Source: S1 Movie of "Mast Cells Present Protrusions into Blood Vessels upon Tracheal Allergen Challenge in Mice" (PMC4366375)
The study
The authors slit open excised mouse tracheas, keep them alive in warm, oxygenated medium and use two-photon microscopy to compare mast cells and dendritic cells with and without allergen challenge.

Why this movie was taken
It shows both cell types in one region of living trachea from a CD11c-EYFP mouse (C57BL/6 background) sensitised to ovalbumin (OVA), one day after OVA challenge. Pink: mast cells, labelled with Alexa 647 anti-OVA IgE. Green: dendritic cells (CD11c-YFP; the authors note some may be macrophages). Red: not named in the caption; most likely blood vessels stained with anti-CD31-PE, as described in the text. Single panel, 3D rendering in a box: first the volume is rotated, then a time-lapse of the same region plays, so movement during the rotation is the viewpoint turning. The printed clock runs from 0:00:00 to 0:20:00 (20 min); stacks were taken every 20 s to 1 min. Scale bar 100 µm.

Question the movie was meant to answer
How are mast cells and dendritic cells arranged in the challenged trachea, and what, if anything, do their positions and shapes do over time?

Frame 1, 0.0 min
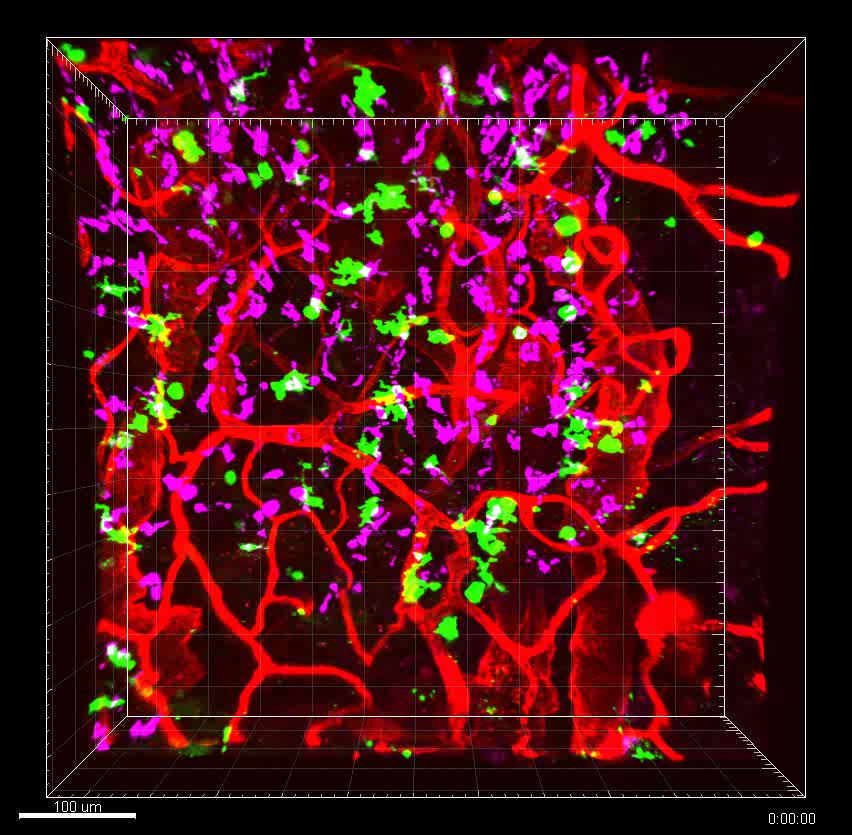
This is the living wall of an allergic mouse airway, where mast cells and dendritic cells share the tissue around a branching blood supply. Mast cells hold IgE on their high-affinity receptor, FcεRI, so labelled anti-OVA IgE marks them; antigen that crosslinks this IgE makes them degranulate. Dendritic cells, reported by CD11c-YFP, take up antigen and can carry it to lymph nodes to prime T cells, although some YFP cells may be macrophages. The experiment asks whether, a day after OVA challenge, these cells stay put, reshape, crawl or meet.

Mast cells are abundant but uneven, dense across about two-thirds of the region and sparse in the rest. Many are elongated or irregular, and some line up along vessels, a common mast cell position. YFP cells are fewer and mixed in shape: some spread with short, ragged processes, others compact and round, perhaps different cell types or motility states. Several gather beside vessels. The broad, fainter vessels are probably lymphatics, which also express CD31.

Where IgE and YFP signals coincide, the two cells may touch, a YFP cell may carry IgE or have taken up mast cell material, or they may merely overlap in depth. The coming rotation can help separate these; motility needs the time-lapse.

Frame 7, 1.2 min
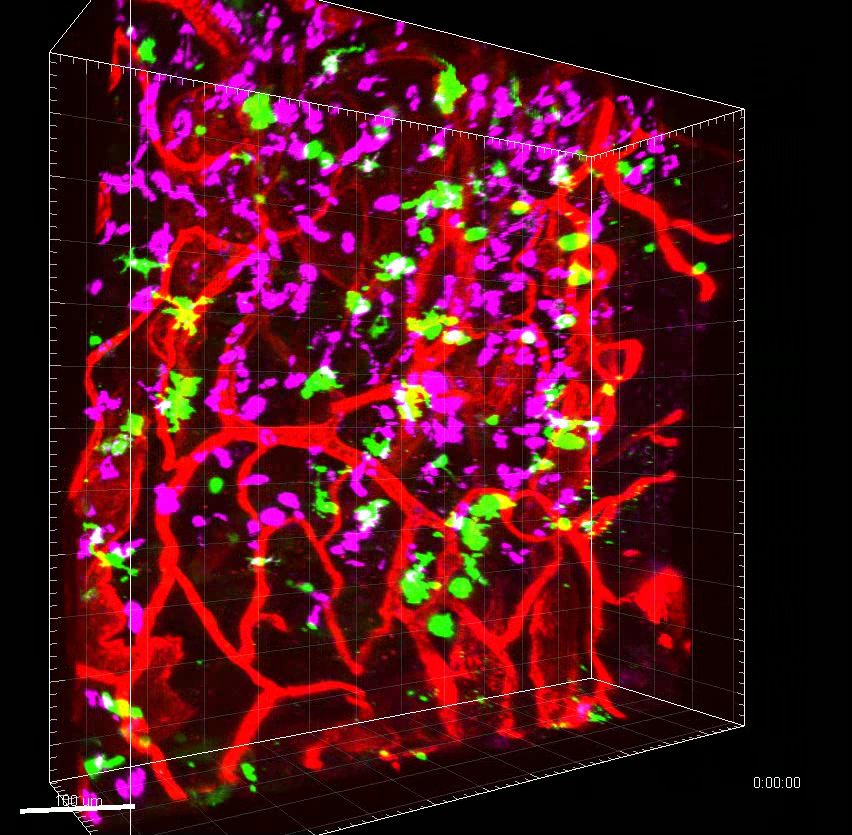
No biological time has passed: the printed clock still reads 0:00:00, so every cell displacement here comes from turning the volume, and nothing can yet be said about crawling or reshaping. The oblique view does test which neighbours are truly close.

Some YFP cells keep their vessel association as the angle changes, notably a branched cell straddling a vessel and a small round one on a vessel branch. These probably lie against the vessel wall, and the round one could even be inside it. Other associations depend on the angle: two rounded YFP cells beside a looped vessel increasingly overlap it, so that overlap is partly projection. IgE–YFP coincidence also shifts in places but persists in some cells, including a compact one among the mast cells, which keeps close contact or IgE carriage plausible without proving either.

Mast cells now look plumper and more crowded, probably from coarser depth resolution and overlapping layers rather than swelling or recruitment.

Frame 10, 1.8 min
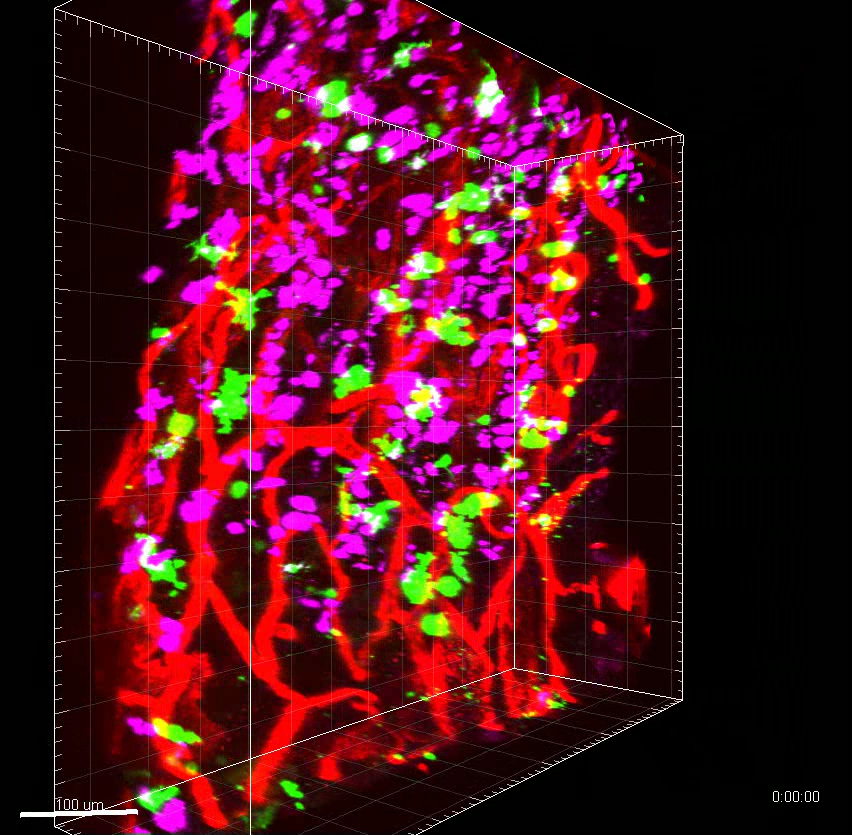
The clock still reads 0:00:00, so the cells are frozen in one instant and only their depth relationships are being revealed.

A column of mast cells keeps its alignment with a vessel as the view becomes steeper, which strengthens the case for true perivascular placement. In other tissues, such mast cells can sample blood-borne IgE and act on vessel permeability; neither is shown here. The branched YFP cell I described as straddling a vessel now has a body that looks largely separate from it, while a process still overlaps it. It more likely sits beside the vessel and probably reaches toward its wall. The small round YFP cell on the vessel branch remains associated with it.

IgE–YFP overlap proves mixed: a large ragged YFP cell loses most of it, a rounded one gains it, and a cell near the main vessel fork keeps it. The last is the better candidate for contact or IgE carriage; the other two changes mainly reflect projection.

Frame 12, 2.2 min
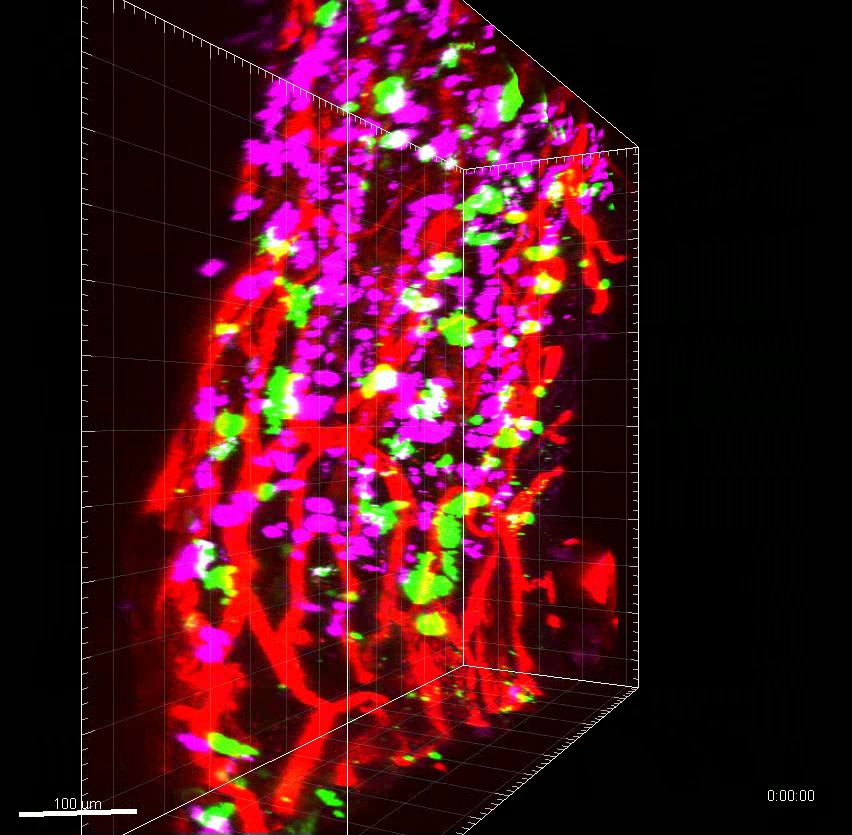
The tissue is still at its first time point (clock 0:00:00), so no cell has crawled or reshaped; the steeper view only tests who is truly near whom.

The most convincing pair lies beside a vessel at the edge of the region. A mast cell and a ragged YFP cell stay side by side through the turn, and their IgE–YFP overlap remains where the two meet. That fits close apposition, perhaps with IgE or mast cell material on or in the YFP cell, though depth blur could still join them. Another mast cell and an elongated YFP cell remain nearly end to end, but the YFP cell's overlap with the underlying vessel shrinks, so it is probably not embedded in the wall.

The large ragged YFP cell that had lost IgE overlap now regains it, and another cell higher in the tissue loses it, as expected from projection. The cell near the main fork still keeps its overlap.

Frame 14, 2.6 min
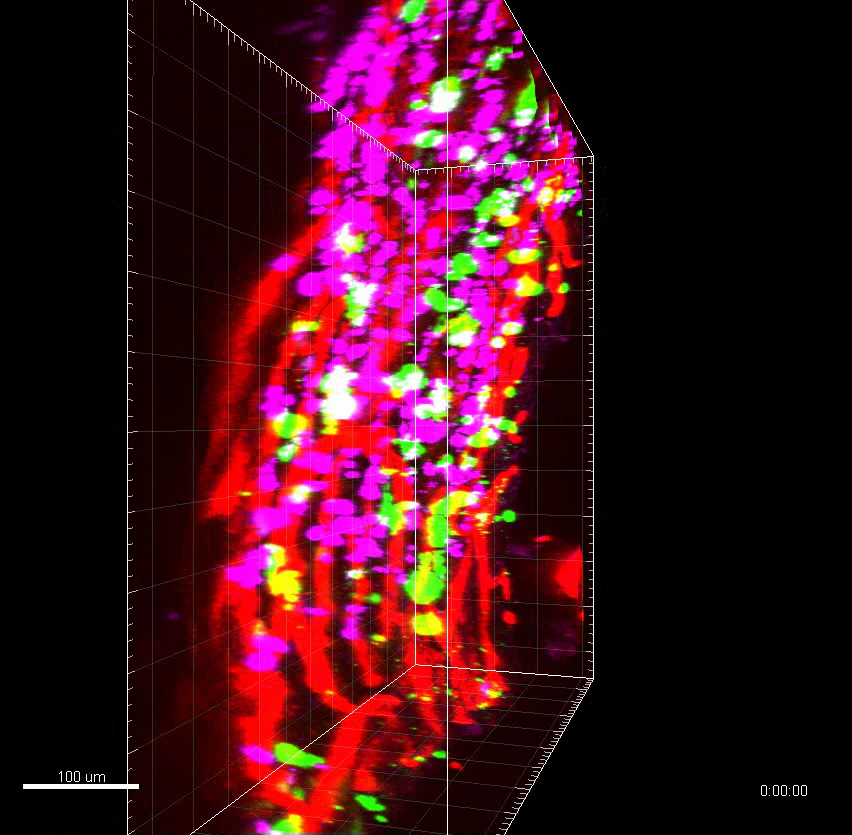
The tissue is still held at its first time point (clock 0:00:00), so the cells' changed spacing comes from the turning view. Seen more steeply, mast cells and YFP cells still intermingle rather than separating into two clear layers, which would put both within reach of the same inhaled antigen. One broad vessel now stands largely clear on the outer side of the mast cell band, so not all mast cells are perivascular.

The pair beside the edge vessel stays close, but its IgE–YFP overlap shrinks and the YFP cell's body now overlaps the vessel instead. Apposition remains likely; the case for IgE carriage weakens. The cell near the main fork also loses some IgE overlap and most vessel overlap, so it is a less secure candidate than I suggested. The large ragged YFP cell becomes almost fully overlapped with IgE, probably because mast cells lie along the same line of sight.

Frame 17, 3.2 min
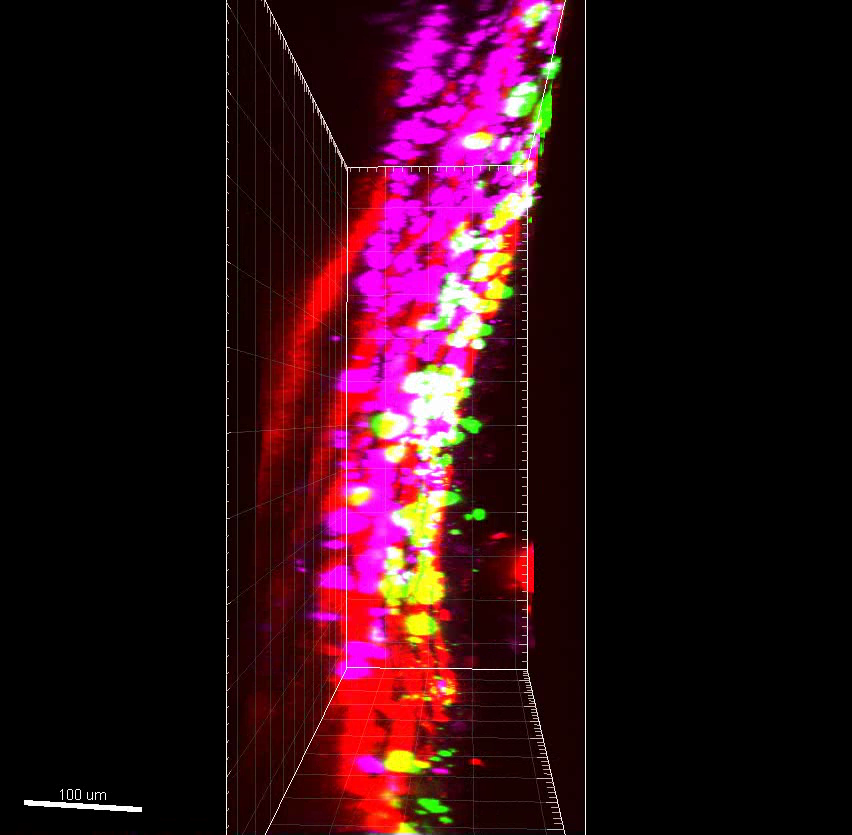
Seen almost edge-on, the airway wall shows a depth order that the earlier angles hid: YFP cells concentrate toward one face of the cellular band, while mast cells extend further toward the other, with overlap between. This corrects my earlier reading of fully intermingled populations. The broad, fainter vessel lies beyond the mast cell side and fine vessels run on the YFP side. Tracheal lymphatics usually lie deeper than the subepithelial capillaries, so the YFP side is probably nearer the lumen, where dendritic cells could sample inhaled antigen; neither lumen nor epithelium is labelled. A few YFP bodies lie beyond that face.

The mast cell and ragged YFP cell beside the edge vessel separate progressively as the view turns, making direct contact unlikely, contrary to my earlier reading. The end-to-end pair stays adjacent. Other IgE–YFP overlap now sums many cells across the sheet, so its increase is no evidence of uptake.

The clock is out of view but last read 0:00:00; nothing here shows motility.

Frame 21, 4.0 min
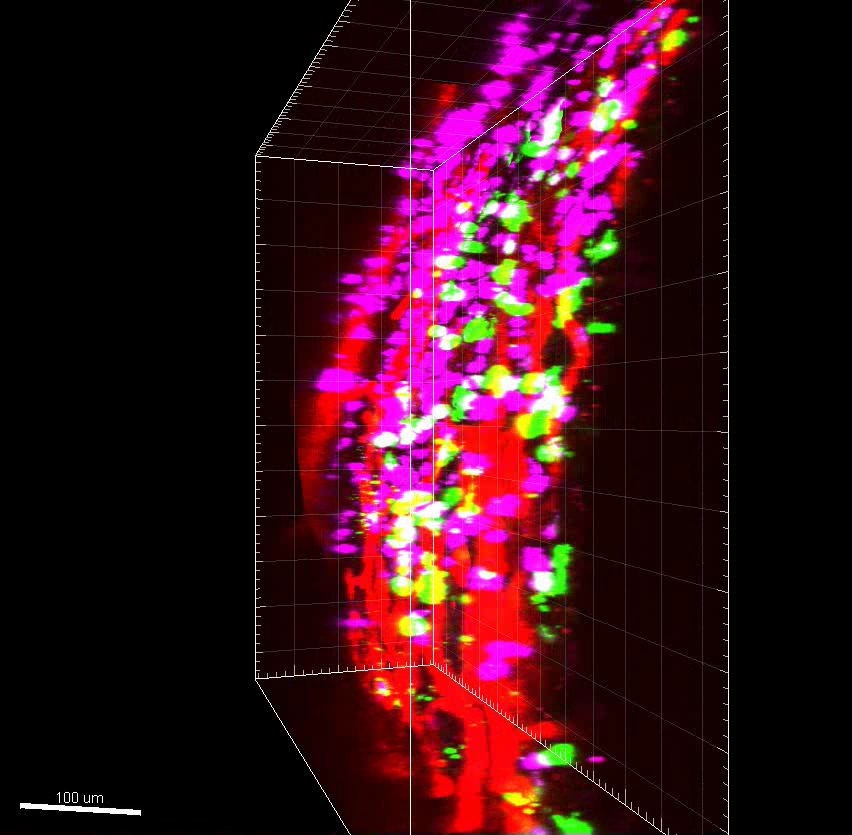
The mast cells now appear to occupy more than one depth, whereas the YFP cells form a thinner layer along one face. As the view passed through its most edge-on angle, the YFP cells narrowed into a single line, supporting the layering I described. A gap then opened within the mast cell population, leaving one group among or close beneath the YFP cells and a sparser strip on the deeper side. That strip stays beside the broad vessel as the view turns, so my earlier reading that this vessel stood clear of mast cells looks wrong. The two groups could probably meet different cues, one nearer inhaled antigen and the other nearer deep vessels.

As the sheet opens again, many YFP cells separate into discrete bodies, confirming that much of the edge-on IgE overlap was projection. The ragged YFP cell at the tissue margin, apparently the same one beside the edge vessel, again shows a mast cell alongside and overlap where they meet. Because its larger mast cell neighbour drew away edge-on, contact is possible but not secure.

All displacement still fits rotation; nothing shows crawling.

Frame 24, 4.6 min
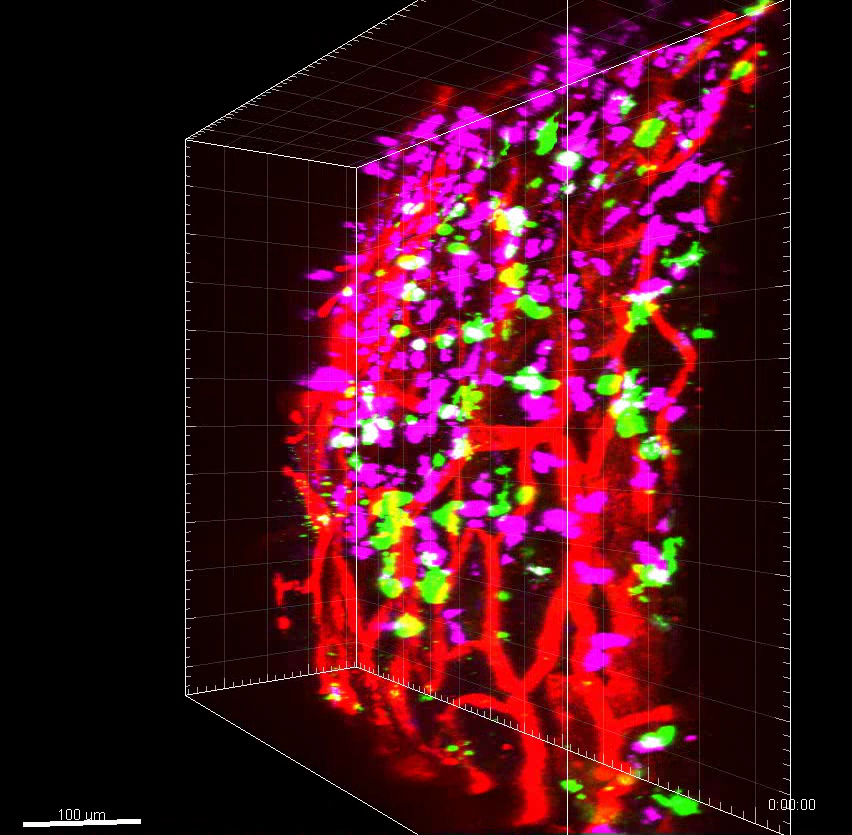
The sheet of airway wall is opening toward a face-on view, and with the clock still at 0:00:00 all displacement is still rotation. Blood supply alone does not seem to set where mast cells settle. The broad CD31 column resolves into forked, looping vessels, and their well-vascularised lower mesh holds few mast cells, while the crowded region has many lying between vessels. Local retention signals or earlier recruitment probably matter too.

Much of the IgE–YFP overlap splits into neighbouring cells: a cluster of rounded YFP cells beside the vessels loses most of it, and some also lose part of their vessel overlap, so they probably lie beside vessels rather than inside them. Two cases survive. The ragged YFP cell at the margin keeps overlap next to its mast cell, but this pair had drawn apart edge-on, so contact remains only possible. A small YFP body separates from a mast cell it had overlapped, yet retains IgE signal, so it may carry IgE or mast cell material, although a small cell behind it could explain this.

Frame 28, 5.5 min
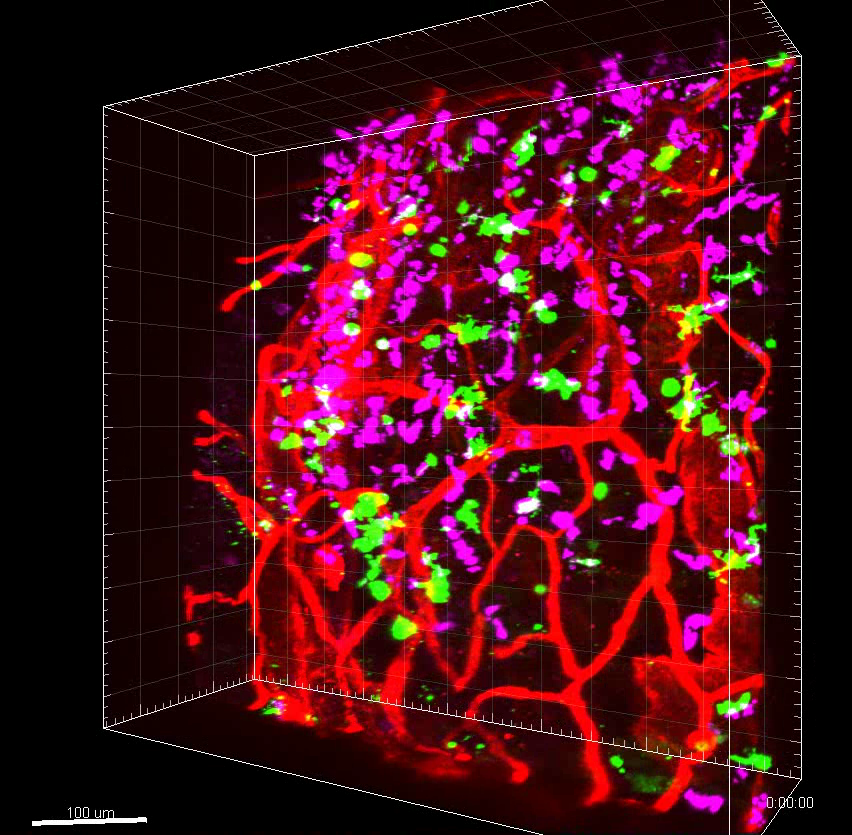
Small round YFP cells prove to lie outside the blood vessels they seemed to sit on. One at a fine branch loses its vessel overlap and ends beside it, and two smaller bodies slide off a neighbouring loop. The clock still reads 0:00:00, so these are depth offsets, not crawling or exit from the blood, and they weaken my earlier suggestion of an intravascular YFP cell.

The vascular column I described as resolving into loops is really two networks superimposed: a narrow, continuous mesh and a broad, fainter, patchy vessel at another depth, probably the deeper one by the edge-on order. The broad one's caliber and weaker CD31 signal fit a lymphatic, probably a drainage and dendritic cell exit route.

Mast cells now line both sides of a large vessel limb, supporting perivascular placement for that subset, though many others remain between vessels.

An isolated, spindly YFP body keeps its IgE signal throughout with no mast cell touching it. It may carry IgE or mast cell material, although autofluorescence is possible.

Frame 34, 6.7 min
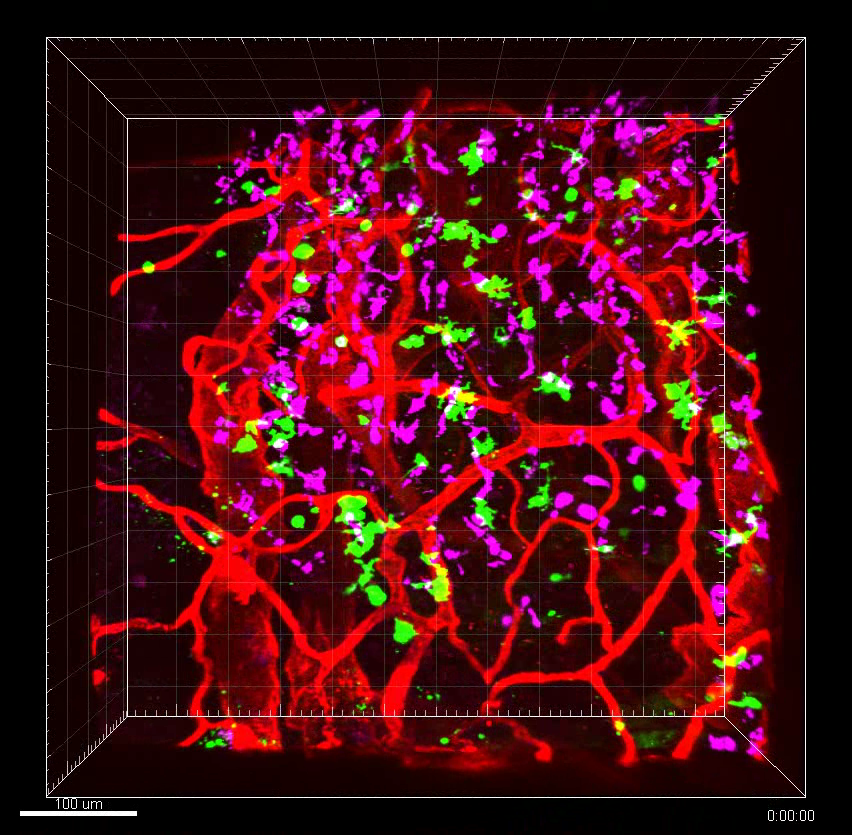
The tissue is still held in one instant (clock 0:00:00), and is now seen straight-on from the other face: the vessel pattern is a mirror image of the opening view, with the mast cell side toward us. The same face-on relations can therefore be checked from the opposite side, but this is not the view in which crawling or reshaping will be judged.

Mast cells that seemed packed along a vessel spread into separate, often elongated or irregular bodies with gaps between them. Their crowding and plumpness were therefore largely depth overlap, and the perivascular subset is probably smaller than the oblique views suggested.

Rounded YFP cells in that column shed much of their vessel and IgE overlap, so most are neighbours at a different depth. Another slides off a capillary loop to lie within the tissue space it encloses, further evidence that it is extravascular. Two exceptions matter: a small round YFP cell stays on a side branch, leaving wall attachment or an intravascular position possible, and a small compact one keeps strong IgE overlap, making it a fair candidate for IgE carriage or close contact. Neither is proven.

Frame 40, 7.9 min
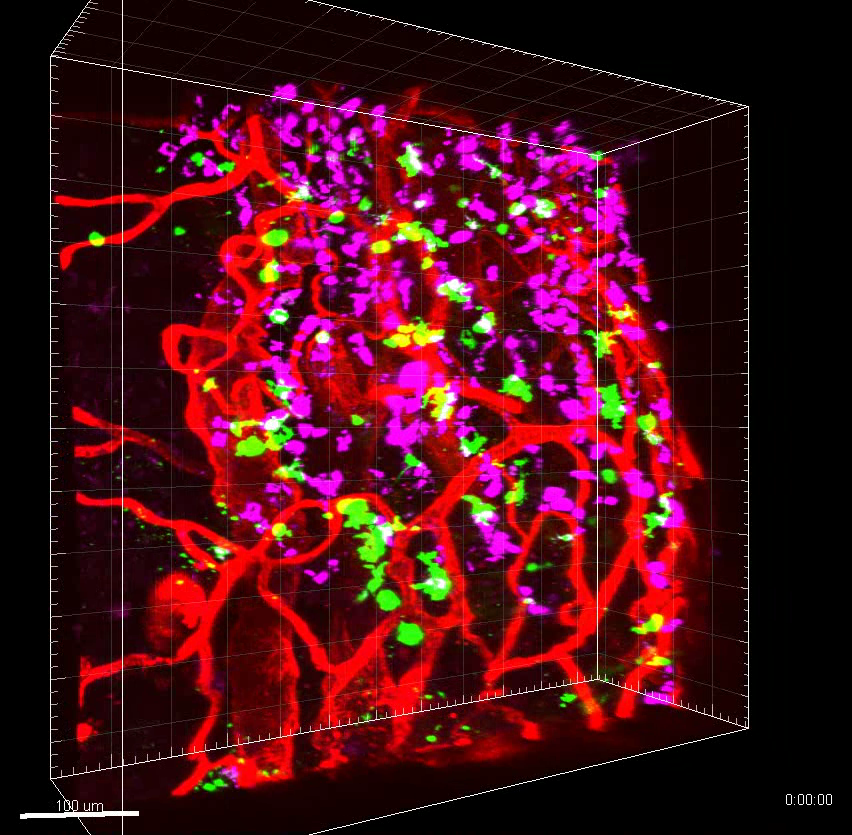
The tissue is still frozen at its first time point (clock 0:00:00), so the turn to the opposite side only tests which neighbours hold up. Several YFP cells prove to be outside vessels: the one I saw overlapping a lower vessel limb now lies clear beside it, while an IgE-positive core remains within its outline. It may carry IgE or mast cell material, or a mast cell may sit behind it. The spindly YFP body also slips off its capillary and keeps its IgE signal, making chance overlap less likely. The ragged YFP cell at the margin still meets a mast cell from this angle, though the pair's edge-on separation leaves contact unproven.

Other YFP cells gain vessel overlap, and mast cells crowd over a central vessel, from projection alone. A rounded CD31-positive structure separates from the lower vessel fork. Edge-on it lay beyond the YFP face, at the limit of the imaged volume, so it is probably outside the main vascular sheet, perhaps a stained tissue fragment or a vessel cut off there. The small round YFP cell stays on its side branch, so an intravascular position remains possible.

